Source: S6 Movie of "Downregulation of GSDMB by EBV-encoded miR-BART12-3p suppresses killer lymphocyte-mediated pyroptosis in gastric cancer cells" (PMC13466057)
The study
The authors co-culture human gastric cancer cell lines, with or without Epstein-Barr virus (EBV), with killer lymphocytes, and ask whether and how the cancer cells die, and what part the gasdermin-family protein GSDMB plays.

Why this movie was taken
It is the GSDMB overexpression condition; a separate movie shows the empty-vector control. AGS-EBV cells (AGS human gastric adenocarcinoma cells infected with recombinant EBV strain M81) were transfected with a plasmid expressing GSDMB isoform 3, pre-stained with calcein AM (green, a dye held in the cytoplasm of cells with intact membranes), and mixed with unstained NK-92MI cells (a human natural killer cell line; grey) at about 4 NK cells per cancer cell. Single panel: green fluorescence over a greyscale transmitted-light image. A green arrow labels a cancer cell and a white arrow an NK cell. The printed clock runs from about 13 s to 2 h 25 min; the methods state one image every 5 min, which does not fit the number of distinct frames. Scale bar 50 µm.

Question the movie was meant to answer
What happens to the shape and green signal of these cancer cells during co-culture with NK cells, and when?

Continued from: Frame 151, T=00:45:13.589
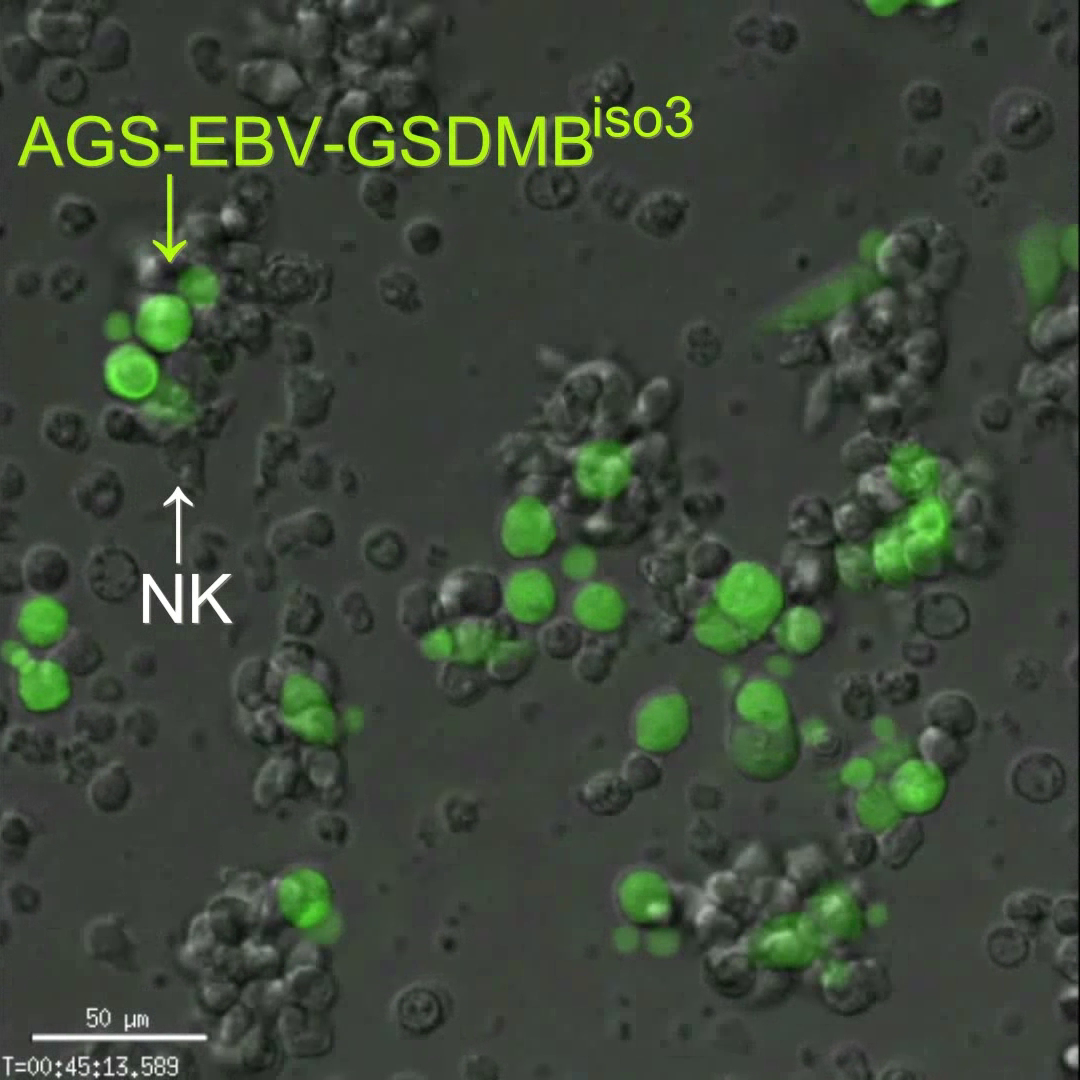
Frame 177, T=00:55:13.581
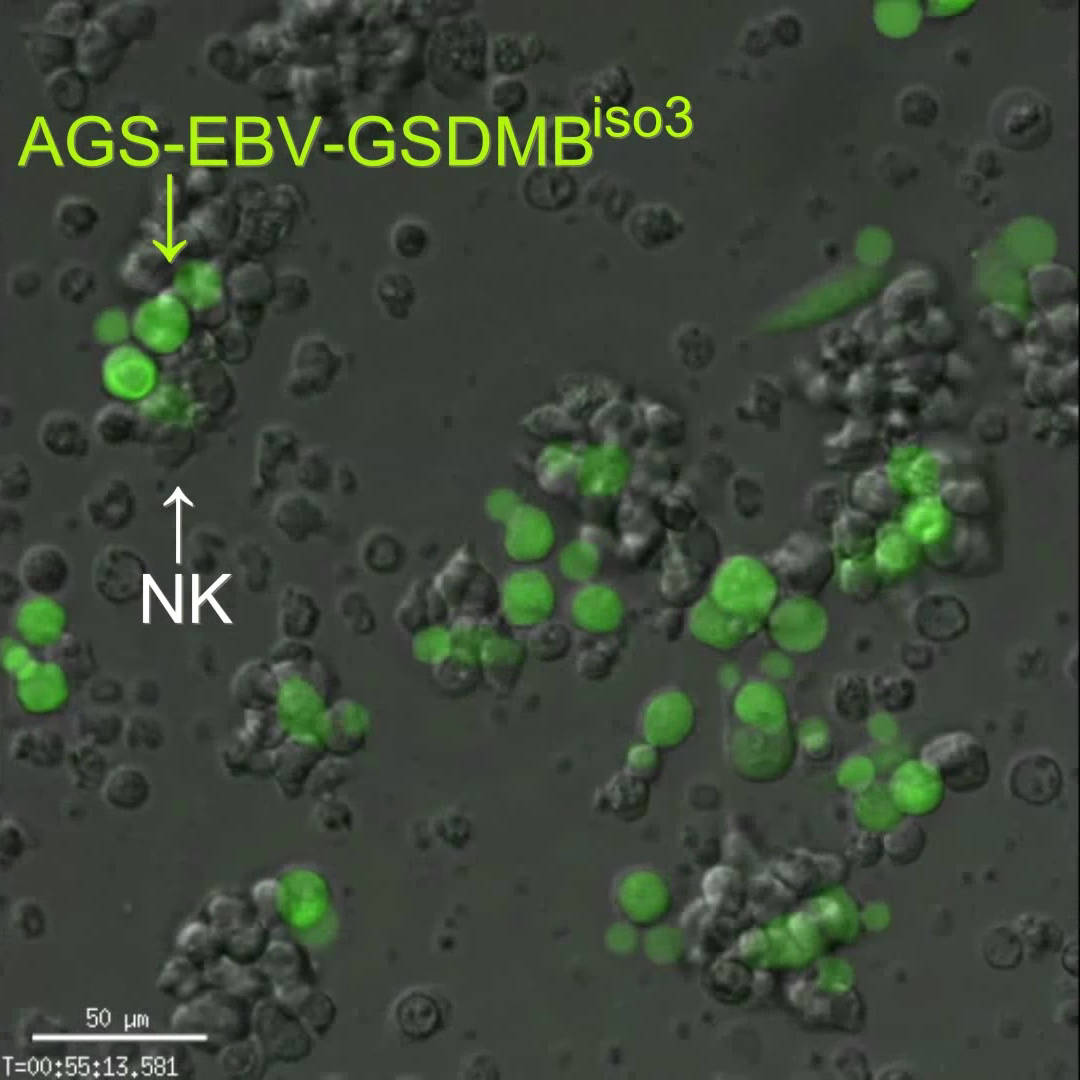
The cancer cells are still ballooning out blebs without a second clear loss of dye, so membrane damage remains mostly sublytic. The body beside the largest pair swells from about 12 to 16 µm across, mostly by 50 min. If it is a sphere, its volume has about doubled. Its calcein looks more dilute than in the adjoining cell, so water entry probably contributes, as expected after pore formation, although cortical pressure could also feed it.

At the far edge of the field, an elongated cell carries a large round bleb, partly in view from 45 min. By 55 min the bleb has swung into view as a smooth sphere of about 16 µm, and the cell body below it is paler and rounder as NK cells crowd its base. New calcein-filled bodies also appear beside the upper cell of the central group, beside the NK-rosetted cell, and where the oval cell faces unstained cells. The spindle keeps its dye and its bleb grows rounder as most of the NK cluster lies off its side, so blebbing there does not seem to need continued broad contact. The ghost cell's upper neighbour remains filled.

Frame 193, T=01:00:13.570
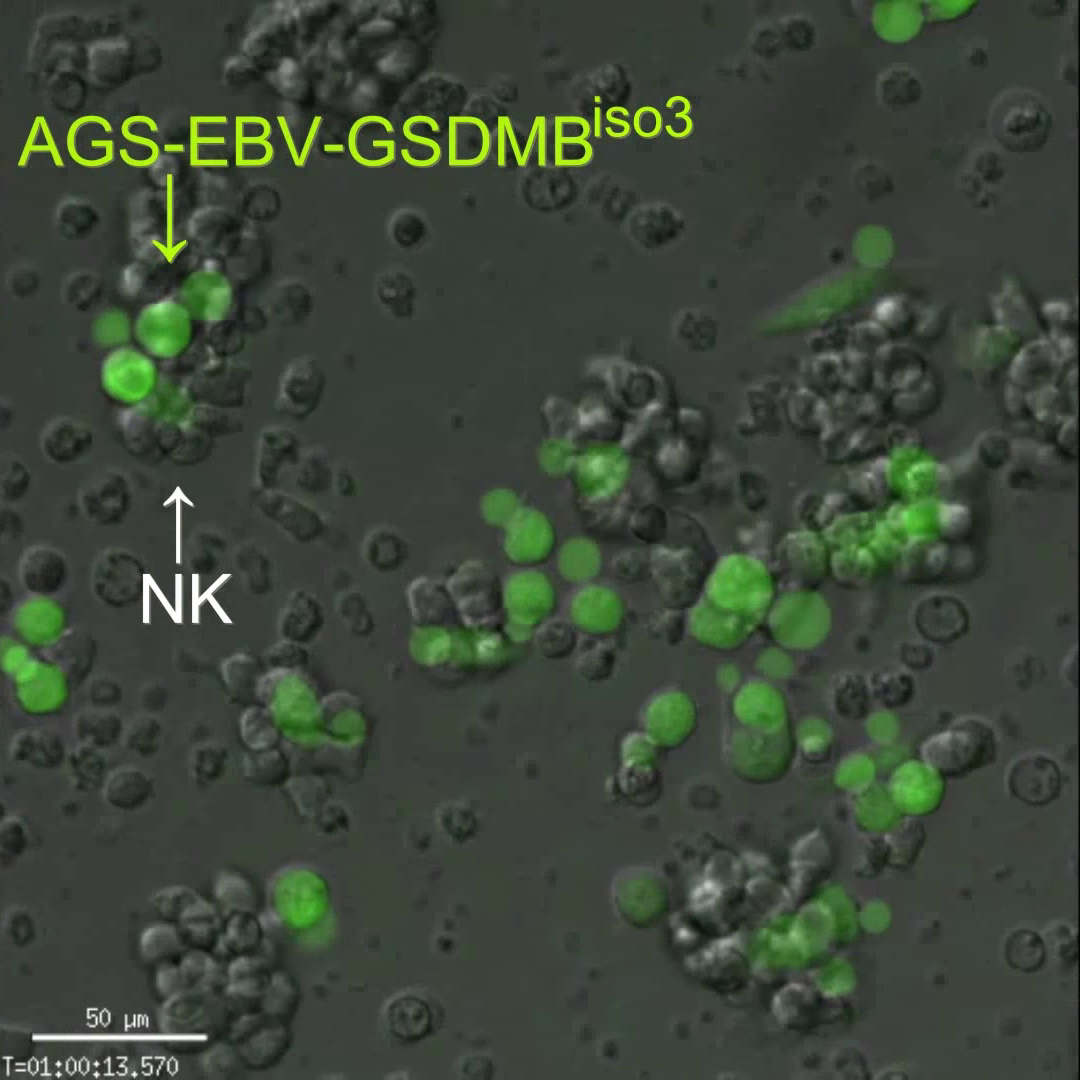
Two more cancer cells now lose their membrane barrier within the same five minutes, so lysis is catching up with the widespread blebbing. The lower single cell fades to a dim, granular ghost and both its blebs disappear, about 30 min after its first blebs were noted. It keeps its outline, as the first ghost did. At the far edge of the field, the large sphere vanishes about 15 min after it was first visible, and only a faint remnant is left, displaced among unstained cells.

In both cases cell and blebs lose dye together, which supports blebs that share the parent's cytosol: one breach, by pores or by a burst bleb, would drain both. The variable delay suggests that membrane repair or the size of the NK hit differs between cells, but it does not identify the pore.

The crowded cell becomes a knobbly mass of calcein-filled bodies, probably through further blebbing, though overlapping NK cells blur this. The spindle and the first ghost's upper neighbour stay filled.

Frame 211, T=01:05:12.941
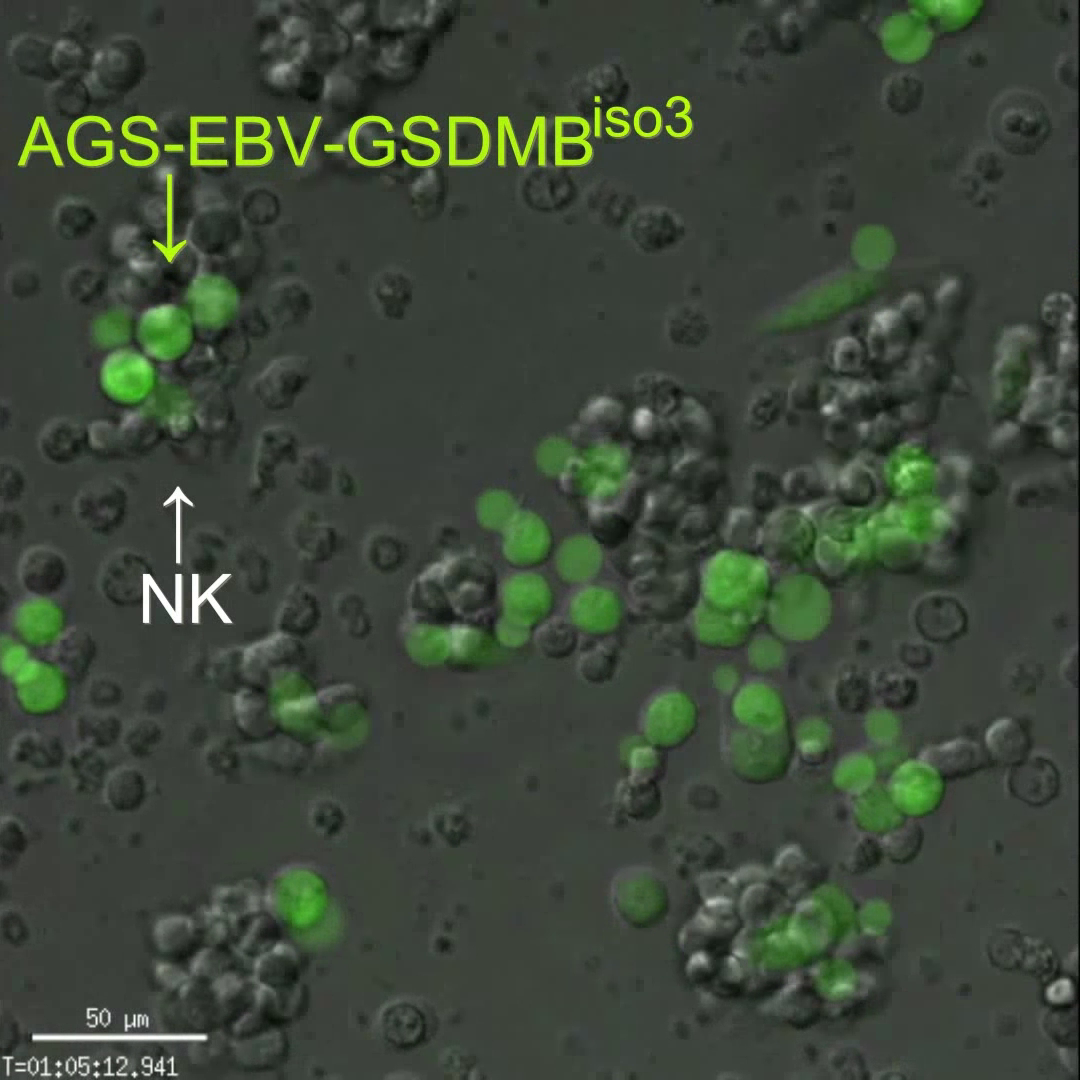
Blebbing continues in the cancer cells, with no abrupt new loss of calcein, so the two lysis events of the previous interval have not started a wave. The upper cell of the largest pair changes from a nearly smooth sphere to a lumpy one with small surface knobs, while its dilute balloon stays filled and widens from about 16.5 to 19 µm. Unstained cells have advanced to its upper side, so fresh NK attack is possible. However, the balloon predates this crowding, and the knobs could equally be cortical contraction in an already damaged cell.

The oval cell between the isolated pairs loses about a quarter of its calcein as its bleb becomes wider, rounder and paler. Intact cells fade by only a few per cent over the same time, so a slow leak may have begun, although the cell also sinks out of focus among NK cells. The bleb under the lowest cell, beside a large NK cluster, also expands. The far-edge remnant moves with its unstained neighbours and keeps weak calcein, so it behaves like a ghost cell with residual dye rather than a fully emptied one. Cells therefore tolerate long blebbing before the barrier fails.

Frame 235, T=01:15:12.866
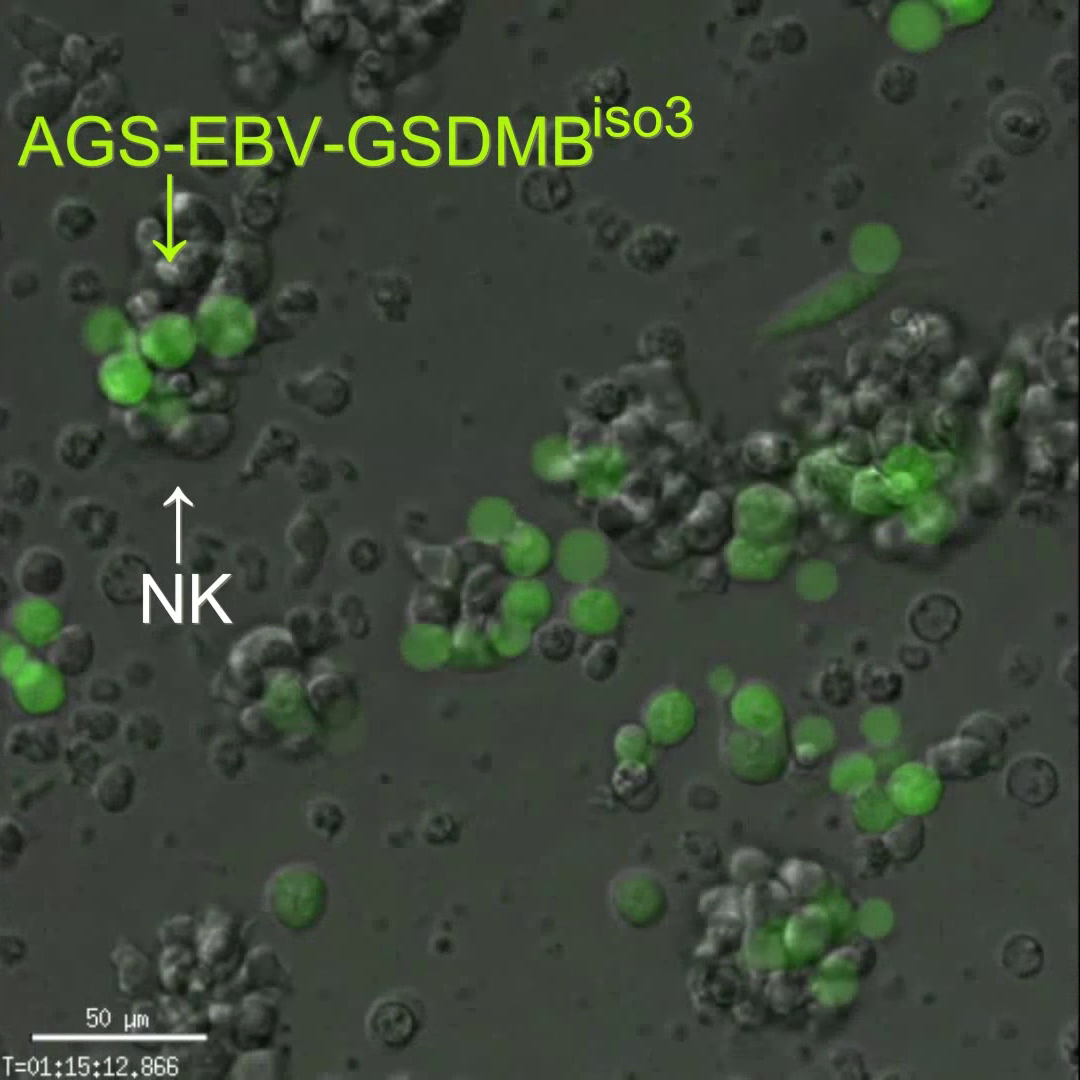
Two cancer cells abruptly lose their membrane barrier between 70 and 75 min, and a third reaches ghost level after a slower fade, bringing the clear losses to six. The upper cell of the largest pair dims sharply and its balloon disappears. The lowest cell fades to a granular ghost without its bleb. The oval cell between the isolated pairs is different: most of its remaining dye has gone by 70 min, and its bleb almost vanishes only by 75 min, which suggests a slow leak, though focus and overlying NK cells blur it. All three had carried large, pale blebs, so prolonged water entry and stretching probably preceded the final breach, though pores or a burst bleb could each drain the cell.

In the largest pair, the lower cell and the small bleb beneath it stay filled. The balloon therefore belonged to the upper cell, whose knobs smooth out as it dims, fitting collapse of internal pressure. The pair had been drawn up against the NK mass by 70 min, but blebbing predates this contact.

Blebs on the spindle and the oval cell left of the central group keep growing, so these cells remain sublytic. GSDMB pores remain plausible but unproven.

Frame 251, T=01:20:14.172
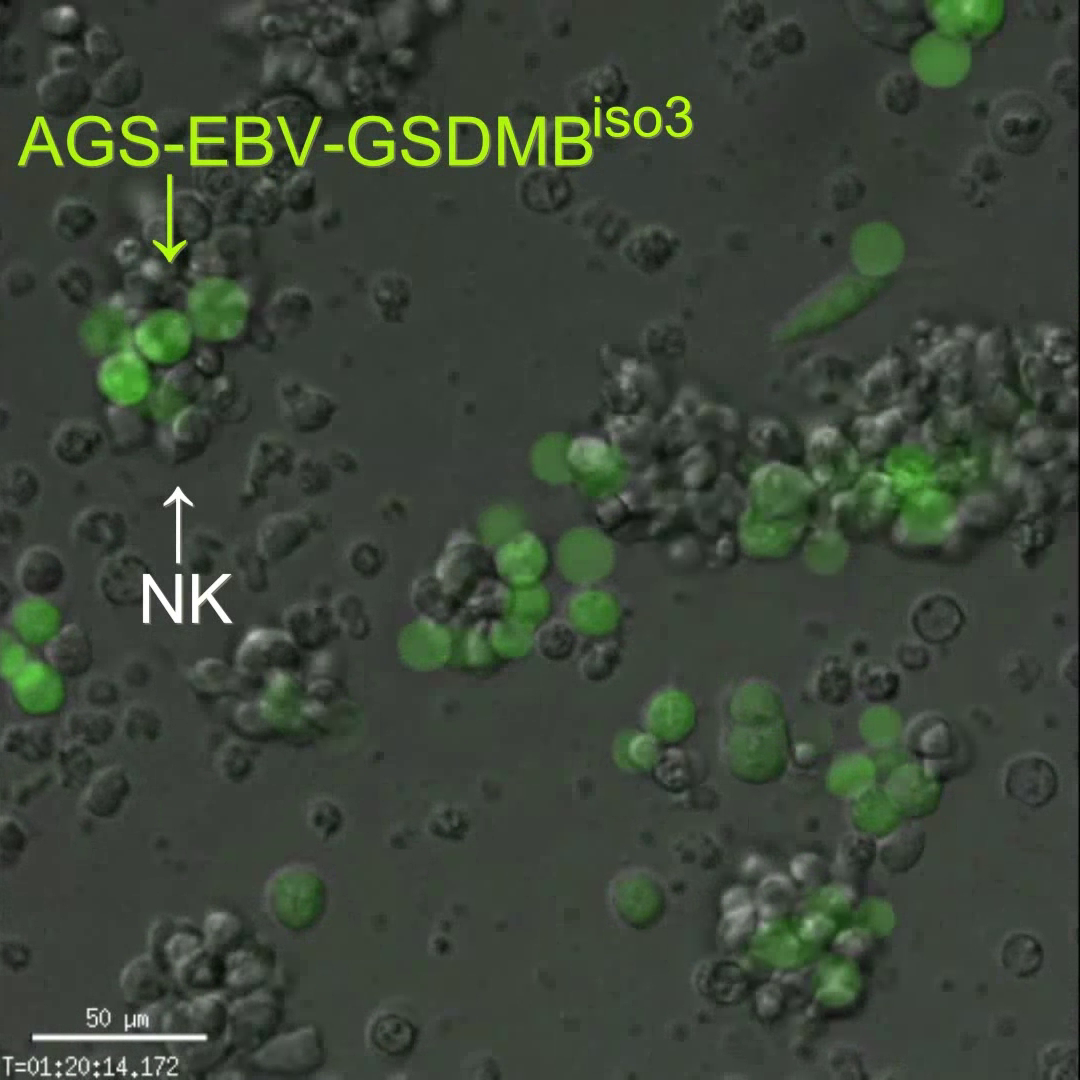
Two more cancer cells lose their membrane barrier, bringing the clear losses to eight. The first ghost's upper neighbour drops to the same dim level as that ghost, about 40 min later, so the two lobes were indeed separate membrane compartments, probably two cells. Its small bleb disappears and the calcein-filled sphere beside it almost does, so both probably shared its cytosol.

In the small group next to it, the brightest round cell also dims sharply, with an unstained cell, presumably NK, pressed against it. Contact predates this loss, so a direct hit is plausible but unproven. Three calcein-filled bodies around it stay bright; they must be sealed-off blebs or belong to other cells, so shared drainage is not universal.

The NK clusters knit into a nearly continuous band, drawing the largest pair inward. The spindle and its bleb keep their dye, so lysis remains unsynchronised.

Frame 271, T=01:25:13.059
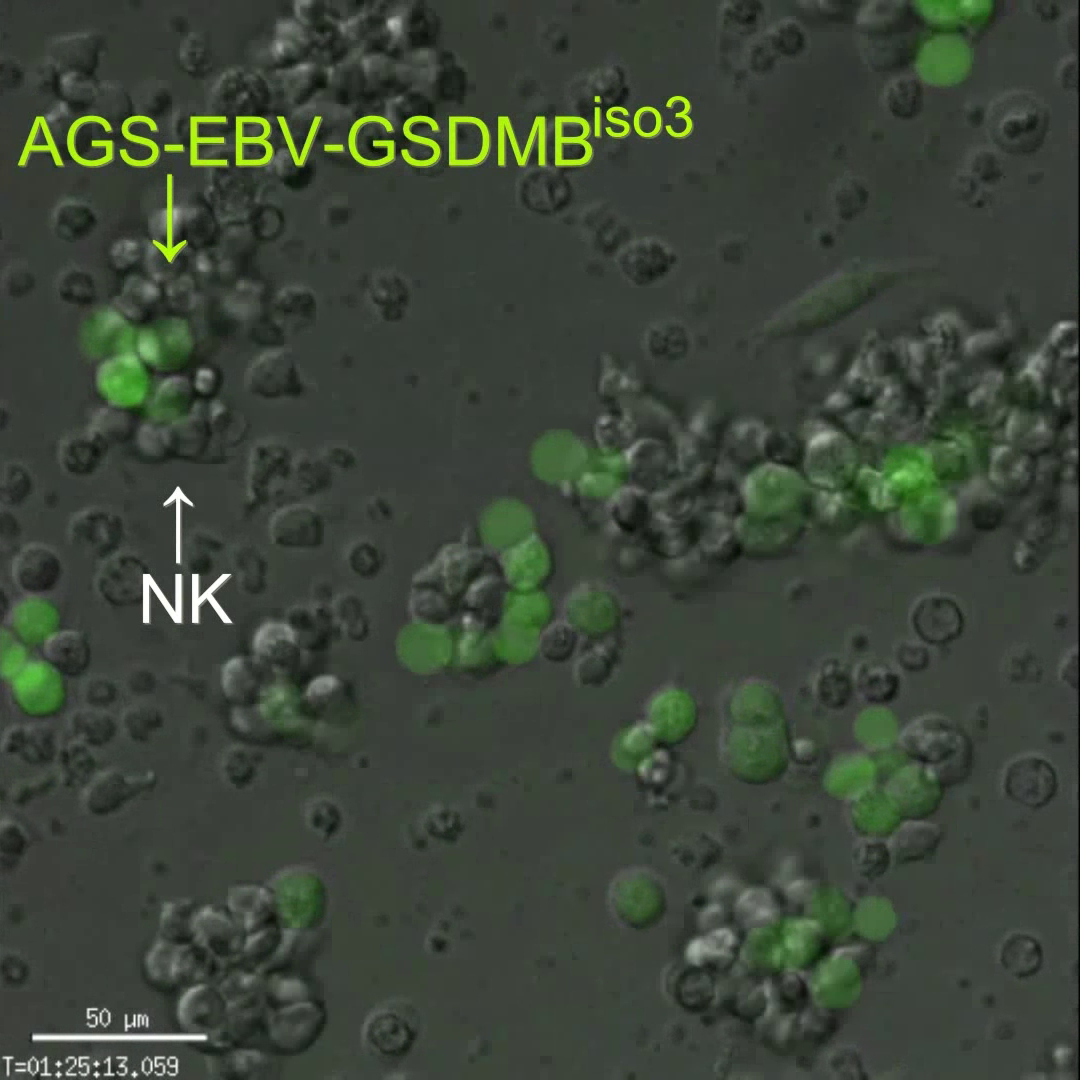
Lysis overtakes blebbing in at least four more cancer cells, bringing the clear losses to twelve. The spindle, which had visibly blebbed for about 45 min, drops to a faint ghost as its roughly 16 µm bleb vanishes. Most NK cells lie off its side, so this fits delayed failure after earlier damage better than a fresh broad attack. The ghost stays elongated, probably held by its adhesions and cytoskeleton, so swelling was concentrated in the bleb rather than rounding up the whole cell.

The lower cell of the largest pair also dims and loses its small bleb, about 10 min after its partner. A round cell beside the NK-centred group dims as the pale balloon next to it disappears. Among the arrowed cells, the upper one loses its large bleb and about half its remaining signal together, while its filled lower neighbour is unchanged. It falls nearly to ghost level, and calcein-filled bodies overlapping its other side keep part of it bright.

Other blebs, including those at the upper edge of the NK-centred group and beside the lower cluster, are still enlarging, so some cells remain sublytic. Coupled drainage supports membrane perforation or bleb rupture without identifying the pore.

